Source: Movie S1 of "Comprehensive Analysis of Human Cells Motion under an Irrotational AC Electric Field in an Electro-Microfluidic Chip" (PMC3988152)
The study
The authors place human cells on a chip with flat gold electrodes on glass (interdigitated, 50 µm wide, 50 µm apart), apply a non-rotating, non-uniform AC voltage, and study how cells respond as frequency, voltage and medium conductivity are changed. Cells are in sucrose-dextrose solution, with DMEM added to set conductivity.

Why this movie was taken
It is a compilation, opening with a title card, of clips under different field conditions. The caption says the cells are JURKAT (human T-cell line, about 15 µm across); the related figures use HEK cells, so the line in each clip is not certain. No fluorescent marker is described; these are camera recordings through a microscope. In some footage, 1 µm polystyrene beads were mixed in to make liquid flow visible. Clips play in real time; recording was started before the field was turned on. No scale is stated for the movie.

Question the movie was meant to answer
How do the cells, and any beads around them, behave relative to the electrodes under each field condition?

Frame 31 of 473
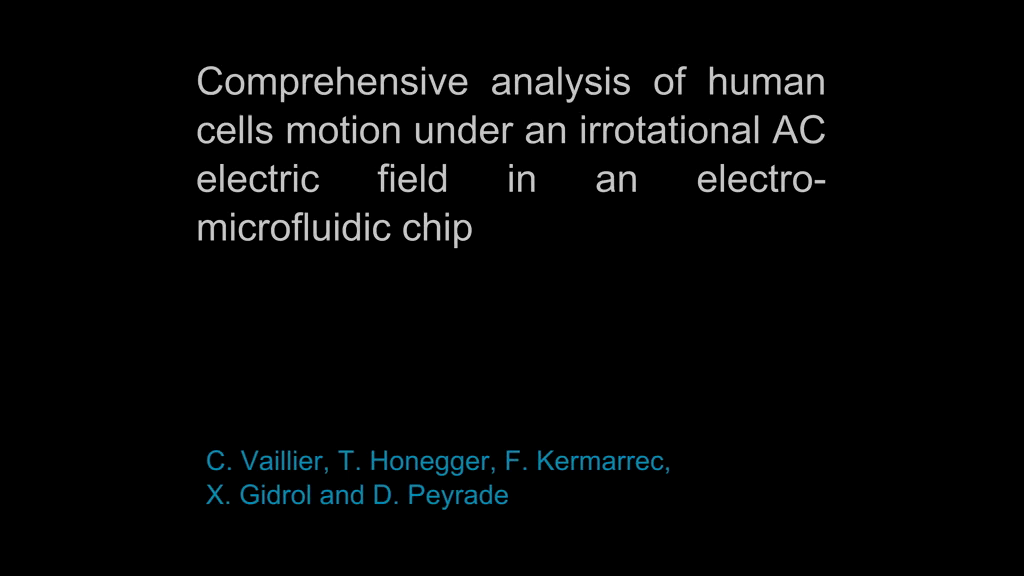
The system is a suspension of human cells, probably Jurkat T cells about 15 µm across, lying over interdigitated gold electrodes in a sugar solution whose conductivity is set by adding DMEM. Each cell is a conductive cytoplasm wrapped in a thin, insulating plasma membrane, so it behaves electrically like a leaky capacitor. At low frequency the membrane charges and shields the interior, making the cell less polarizable than a conductive medium. At higher frequency the field passes through the membrane and the cytoplasm's ions dominate. From other dielectrophoresis work, a cell less polarizable than its medium is pushed away from strong field, which peaks at electrode edges, while a more polarizable one is drawn there. The field also moves the liquid, by electro-osmosis at the electrodes and by heating, and this flow can drag cells along; 1 µm beads, where added, help report it. Polarized cells can also attract each other into chains. The experiment asks which of these forces wins as frequency, voltage and conductivity change.

The frame is only the title card, naming motion under an irrotational AC field, so no cells, beads or electrodes are visible and the cells' starting state cannot yet be judged.

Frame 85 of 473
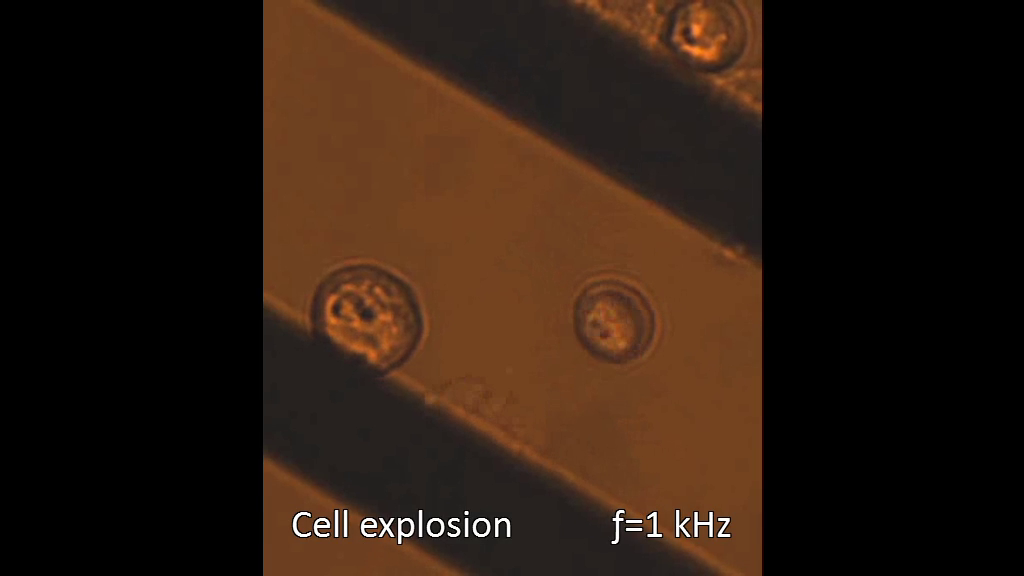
The cells are now being carried by electrically driven liquid flow. The card lists AC electro-osmosis and an electrothermal effect at 1 kHz and 0.178 V/µm, vortices rolling at the electrode edges. Two cells start partly over one electrode and leave it differently. The smaller, out-of-focus one eases steadily off the metal first and comes to hover mid-gap. The larger one, about 19 µm wide, barely moves at first, then leaves abruptly and, motion-blurred, crosses to the opposite electrode within about six frames, coming to rest against its edge. The smaller cell also goes from out of focus to sharp, so it probably moved vertically, as in a rolling vortex. Negative dielectrophoresis could help push cells off the edge, but would not bring one to the other. A third cell in the next gap stays put, perhaps stuck.

The caption says "cell explosion", yet both travelling cells keep round outlines, so no rupture is visible yet. At 1 kHz the membrane has time to charge, and this field could put roughly 2 V across it, above typical electroporation thresholds. The granular interiors may be early damage, or simply better focus.

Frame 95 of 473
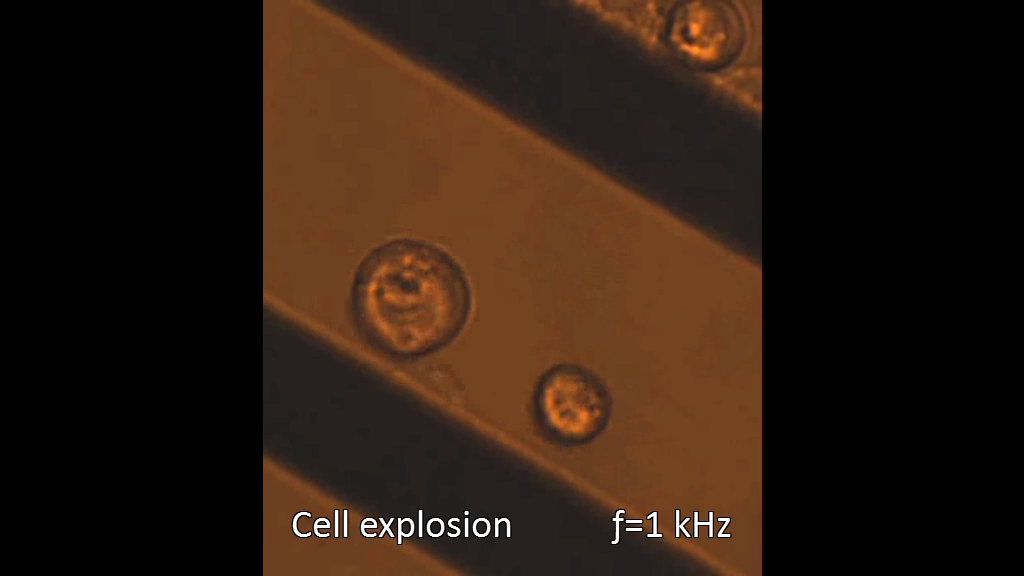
The smaller cell is being shuttled between electrode edges, which fits circulating liquid better than a steady one-way push. It creeps from mid-gap toward one electrode, jumps to its edge, then reverses and swiftly crosses back almost to the opposite edge. Its rim darkens and its centre brightens on the return, suggesting a change of height, as expected in a vertical roll. A roll confined to one edge would not carry it right across, so it probably passed from one roll to another; a change in drive or in the cell's polarizability could also contribute.

The larger cell stays at its edge until its neighbour is on the way back, then lifts into the gap the opposite way. Two cells crossing one gap in opposite directions at the same time argues against a uniform current and fits rolls with return flow. Its granules change arrangement late in that move, probably because flow shear turns the cell. The stationary cell in the next gap may be adhered. All three remain round and bounded, so there is still no explosion, but the larger cell widens gradually from about 19.5 to 21 µm. That is probably early swelling, although focus and motion blur could add to it.

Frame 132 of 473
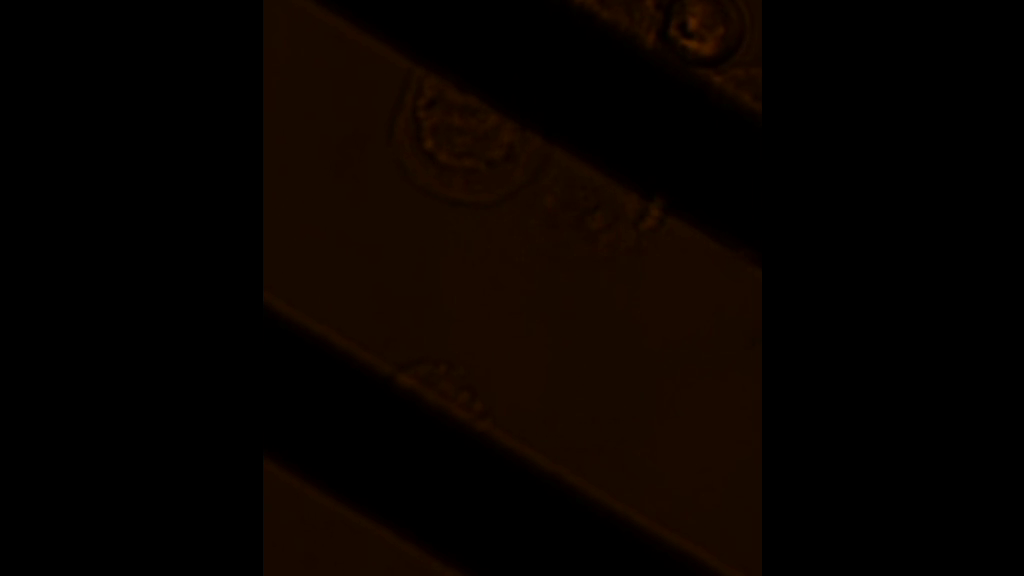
The captioned explosion is now happening: two cells swell and lose their barrier, probably because the charging field electroporated their membranes. Ions and small sugars would then leak through the pores while trapped macromolecules draw in water, as in colloid-osmotic lysis elsewhere; electrode chemistry or heating could contribute.

The smaller cell fails first. It rapidly widens from about 13.5 to 22 µm and loses its dark rim and internal contrast, as expected if its cytoplasm is diluted or escaping. Granules then appear beyond its fading outline, and it ends as a smear of debris at the opposite electrode edge. The larger cell reaches that edge earlier and swells more slowly, from 21 to about 25 µm, until it touches its neighbour; a thin, bulging envelope separates from a granular core, probably nucleus and organelles, but remains visible as the clip fades out.

Induced membrane voltage scales with radius, so size alone would predict that the larger cell fails first. Position in the field, membrane state or earlier damage must therefore matter too. The cell in the next gap barely changes, so vulnerability differs between cells or with local field.

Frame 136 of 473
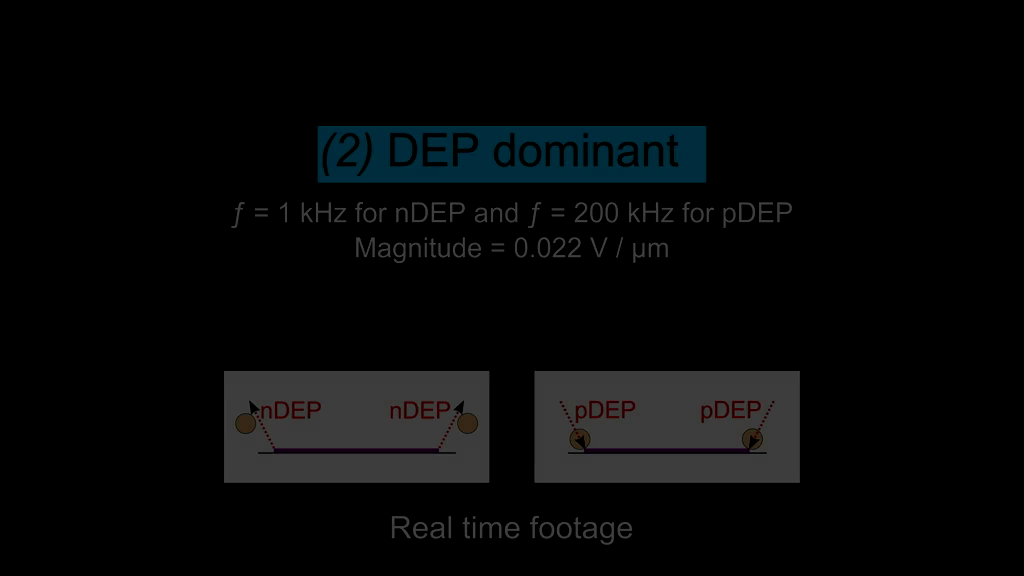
The experiment now moves to a condition meant to let each cell's own polarization, rather than liquid flow, decide where it goes. No cells are visible yet: the exploding clip has faded with the larger cell's envelope still discernible, so its final fate is unknown.

The new card gives 0.022 V/µm, about eight times weaker. That would put roughly 0.25 V across a Jurkat-sized membrane, below usual electroporation thresholds, so the cells should probably stay intact. At 1 kHz the sketch has cells repelled up and away from electrode edges; at 200 kHz it has them drawn down onto those edges, as field reaches the conductive cytoplasm.

Lower voltage should suppress electrothermal flow most steeply. Dielectrophoresis and electro-osmosis both scale roughly with voltage squared, so dominance at 1 kHz probably also needs a different medium conductivity. At 200 kHz electrode charge layers have little time to form, weakening electro-osmosis.

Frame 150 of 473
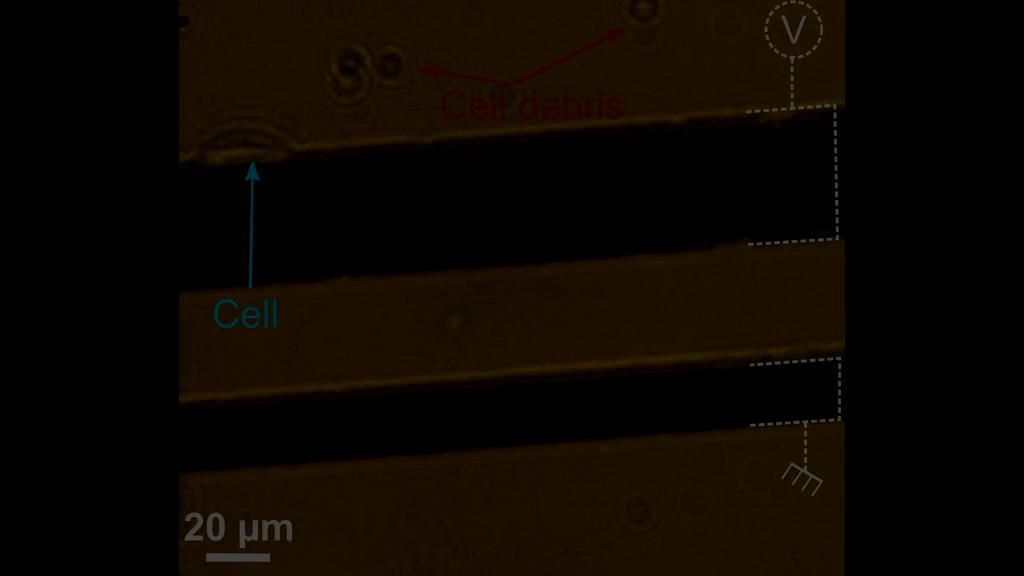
A cell now sits at the edge of the energised electrode, the strong-field site where its own polarization should matter most. Only a crescent of it shows in the gap; the rest probably lies over the opaque metal, which blocks the transmitted light. The clip is still fading in, so no motion can be judged, and the cell may simply have settled there or been held by an earlier field. Its visible outline is smooth, with no bulging envelope like that of the swelling cell, though most of the cell is hidden.

Debris in the same gap makes a useful comparison. Without a sealed membrane around conductive cytoplasm, fragments should polarize differently and, being small, feel weaker dielectrophoresis, so they mainly report flow. If the cell leaves the edge at 1 kHz while debris barely drifts, that favours negative dielectrophoresis over drag.

By the scale bar, the electrodes are about 40 and 20 µm wide, unlike the stated 50 µm, so local fields may differ.

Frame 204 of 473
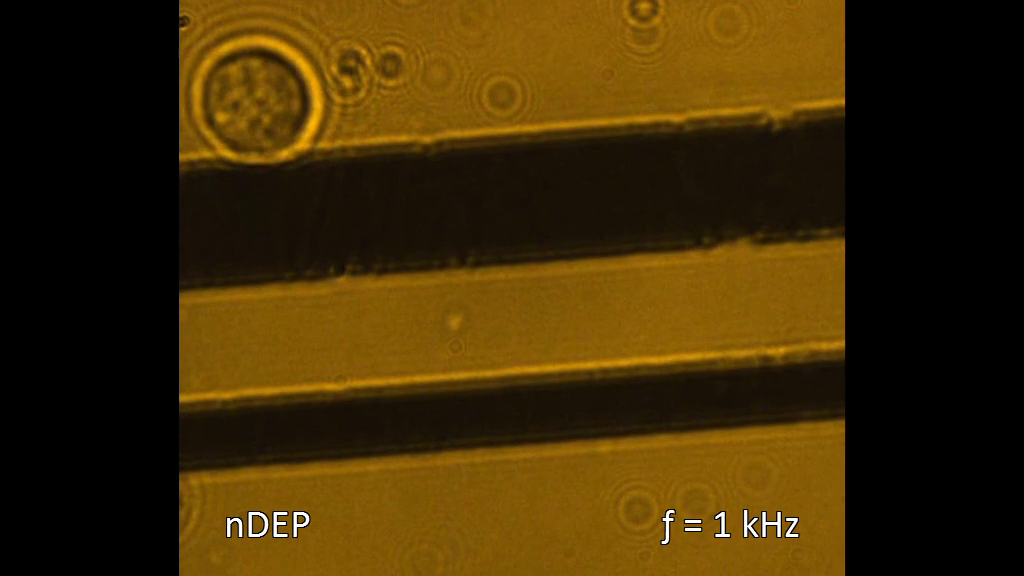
Negative dielectrophoresis is probably pushing the cell off the energised electrode and into weaker field. At 1 kHz its charged membrane shields the cytoplasm, making it less polarizable than the medium. The cell was indeed mostly over the metal, where its faint outline is now visible; it emerges quickly, then slows as it clears the edge, as expected when the field gradient weakens with distance. Its rim sharpens, so it may also be rising, and its shifting granules could reflect refocusing or slow rolling.

Neighbouring debris hardly moves, which argues against strong flow unless it is stuck to the glass. AC electro-osmosis near the surface usually runs from the edge inward over the electrode, opposite to this motion.

The cell stays round, with no swelling. By the scale bar it is about 30 µm wide, twice a typical Jurkat; if that is right, my 0.25 V membrane estimate should be nearer 0.5 V, leaving less margin below electroporation.

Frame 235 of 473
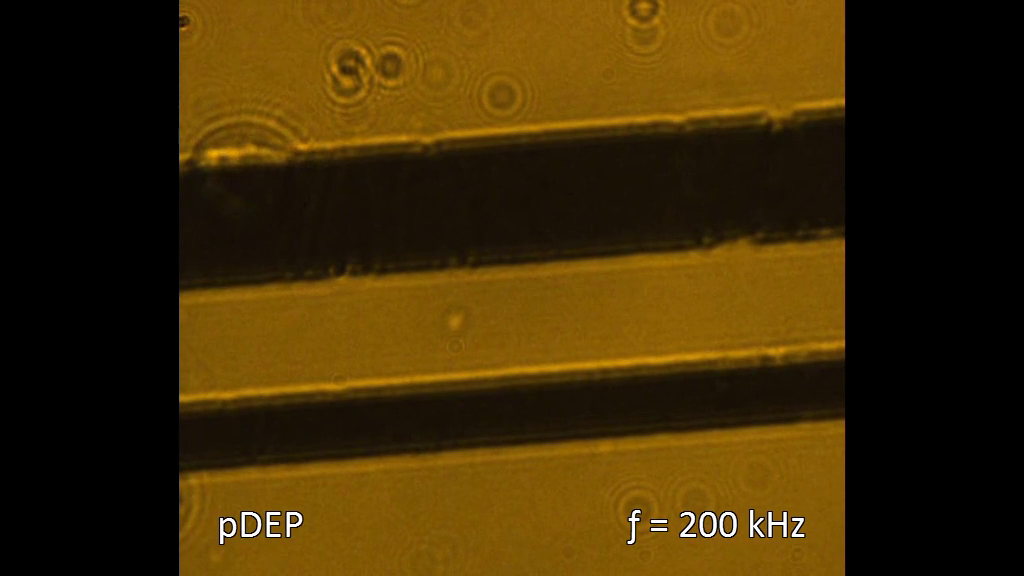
The cell has reversed direction and is now drawn back onto the electrode, as expected for positive dielectrophoresis. At 1 kHz it was still easing away from the edge, more and more slowly. After the switch to 200 kHz it returns, gently at first, then quickly as it meets the edge, and ends with only a crescent still in the gap. Speeding up near the edge fits a pull that steepens where field is strongest.

At 200 kHz the membrane has little time to charge, so field enters the cytoplasm, whose ions probably make the cell more polarizable than the medium. Its crossover frequency should therefore lie between 1 and 200 kHz. This also suggests the membrane still retains those ions, and no swelling is visible.

Inward electro-osmosis could produce the same direction, but should be weak at this frequency, and nearby debris stays put, though it may be stuck. The crescent resembles the clip's opening position, so an earlier attractive field may have held the cell there.

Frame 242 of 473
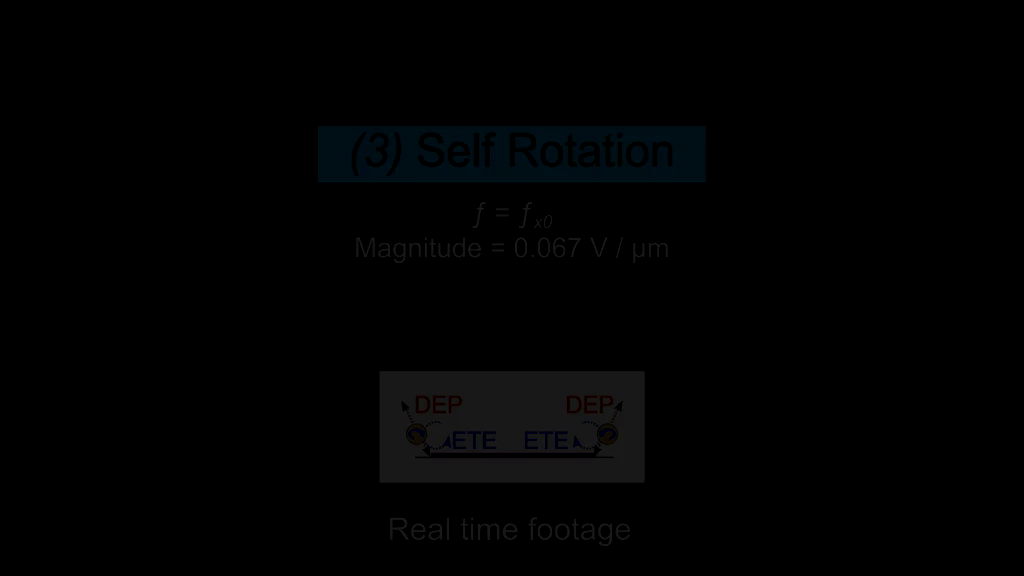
The cell stays held at the electrode edge as the 200 kHz clip fades, its crescent unchanged, as expected if attraction has pressed it against the metal. The next test sets the drive at f_x0, presumably the crossover frequency where polarizations of cell and medium balance and the net dielectrophoretic pull on the cell falls to about zero. No rotating cell is visible yet.

At 0.067 V/µm, about three times the last field, dielectrophoresis would rise roughly ninefold but electrothermal flow some eighty-fold, since heating adds to its voltage dependence. The sketch shows a cell at each electrode edge, with dielectrophoresis arrows pointing both ways and electrothermal flow curling past it. Flow shear could therefore spin a cell that is neither captured nor expelled.

A non-rotating field should not by itself turn a uniform sphere, but an off-centre nucleus or local phase differences could add electrical torque. The membrane still charges substantially near crossover, so larger cells may approach electroporation thresholds.

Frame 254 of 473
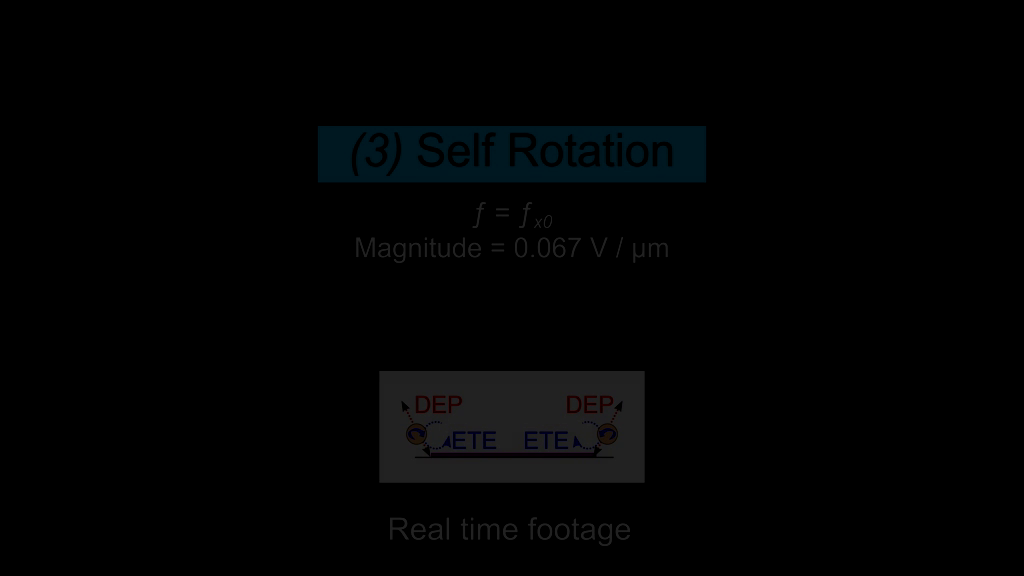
The cells have still not been shown responding to the crossover-frequency field: only the explanatory card appears and fades, so there is no new evidence about rotation, capture or membrane damage.

The sketch does make a testable prediction. It draws the cells at opposite edges of one electrode turning in mirror-image senses beside mirror-image electrothermal rolls. Each cell should therefore roll about an axis parallel to its edge, so its nucleus and granules would sweep across its face perpendicular to the edge, disappear and return, while its outline stays nearly in place.

Debris or beads circulating close by would support flow shear as the cause. A cell spinning in still liquid would instead suggest electrical torque on its polarized membrane and cytoplasm. Repeated, whole-cell turning would also argue against active movement, since crawling in T cells generally takes minutes and needs adhesion.

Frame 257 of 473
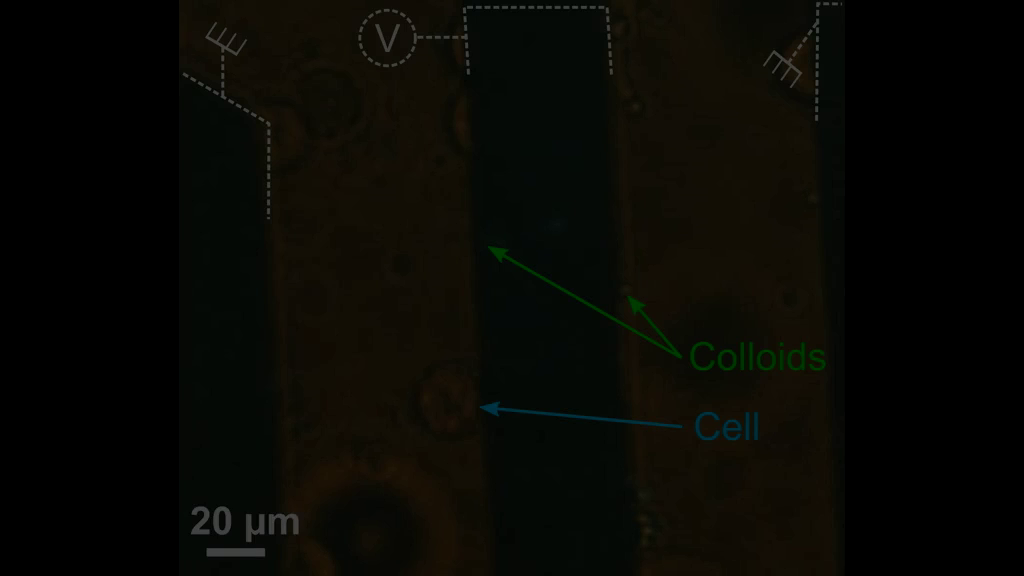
The cell about to be tested sits in the gap beside the energised electrode, where electrothermal flow should be strongest if the sketch is right. Its whole outline lies just off the metal, unlike the crescent left showing by the cell captured at 200 kHz, which fits a cell neither pulled in nor pushed away. The clip is still fading in and the field may be off, so this could equally be where it settled. Two neighbours along the same edge are partly hidden by the metal, so cells may differ in crossover frequency or starting position.

The cell is round and about 20 µm wide by the scale bar, with uneven granules that could serve as rotation marks. The labelled colloids, probably the 1 µm beads, lie at both electrode edges. Dielectrophoretic speed scales with radius squared, so beads should feel it hundreds of times less than this cell and mainly trace flow. No rotation or circulation can be judged yet.

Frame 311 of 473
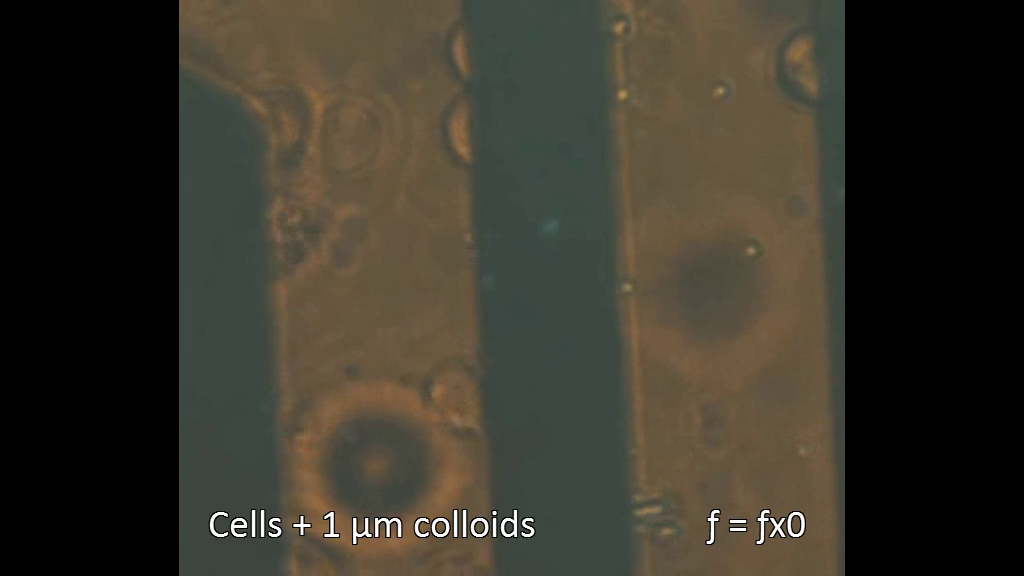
The labelled cell is probably being turned in place at the electrode edge, perhaps by electrothermal flow as the card proposes. It keeps nearly the same position while its granules rearrange almost completely from one frame to the next, and a similar pattern tends to return about every six frames. That recurrence is modest, so sense and rate remain uncertain. A large out-of-focus body later drifts over the cell and its bright halo covers the lower rim, so brightness there is no longer a reliable mark. Two neighbours partly over the same electrode show crescents that repeatedly widen and narrow out of step with each other; uneven cells rolling or rocking at the edge would do this, whereas a focus change would affect both together.

Beads and debris give partial support for local flow: particles come and go around the edges, and some beads at the far electrode edge end as motion streaks. Other beads there never move, so they are probably stuck or trapped, and my expectation that beads mainly trace flow was too general.

The large defocused bodies drift one way along the electrodes while small dark particles in the same gap drift the other, so flow probably varies with height or recirculates. Edge cells follow neither, so some adhesion or residual dielectrophoresis probably holds them. None visibly bursts, but a granular patch without an outline emerges at the opposite electrode edge late on, perhaps remnants of a cell or a clump of particles.

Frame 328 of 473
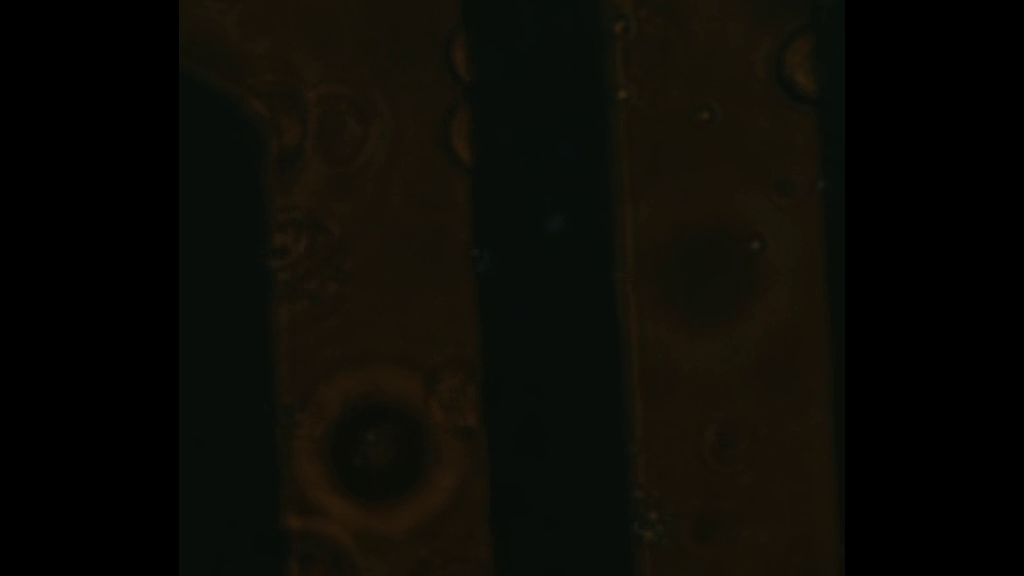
The edge cells remain neither captured nor expelled as this clip fades, consistent with net dielectrophoresis near zero while torque or local flow keeps working on them. The labelled cell holds its place and its granules change arrangement again, but the halo of the defocused body now lies across it, so it adds little new support for turning. The clearer evidence comes from the two neighbours partly over the same electrode: one crescent widens while the other narrows, then the two swap, without net displacement. That fits uneven cells rolling or rocking at the edge and argues against a shared focus change.

Beads at the opposite edge keep exchanging places within a small cluster, as expected of a confined roll of liquid, and the granular patch across the gap spreads a little further from its electrode and churns in place.

The drift stays mixed: the large defocused bodies move one way along the electrodes while a bead and a small ring-like body move the other. No visible cell swells or bursts, though membrane leakage would not necessarily show.

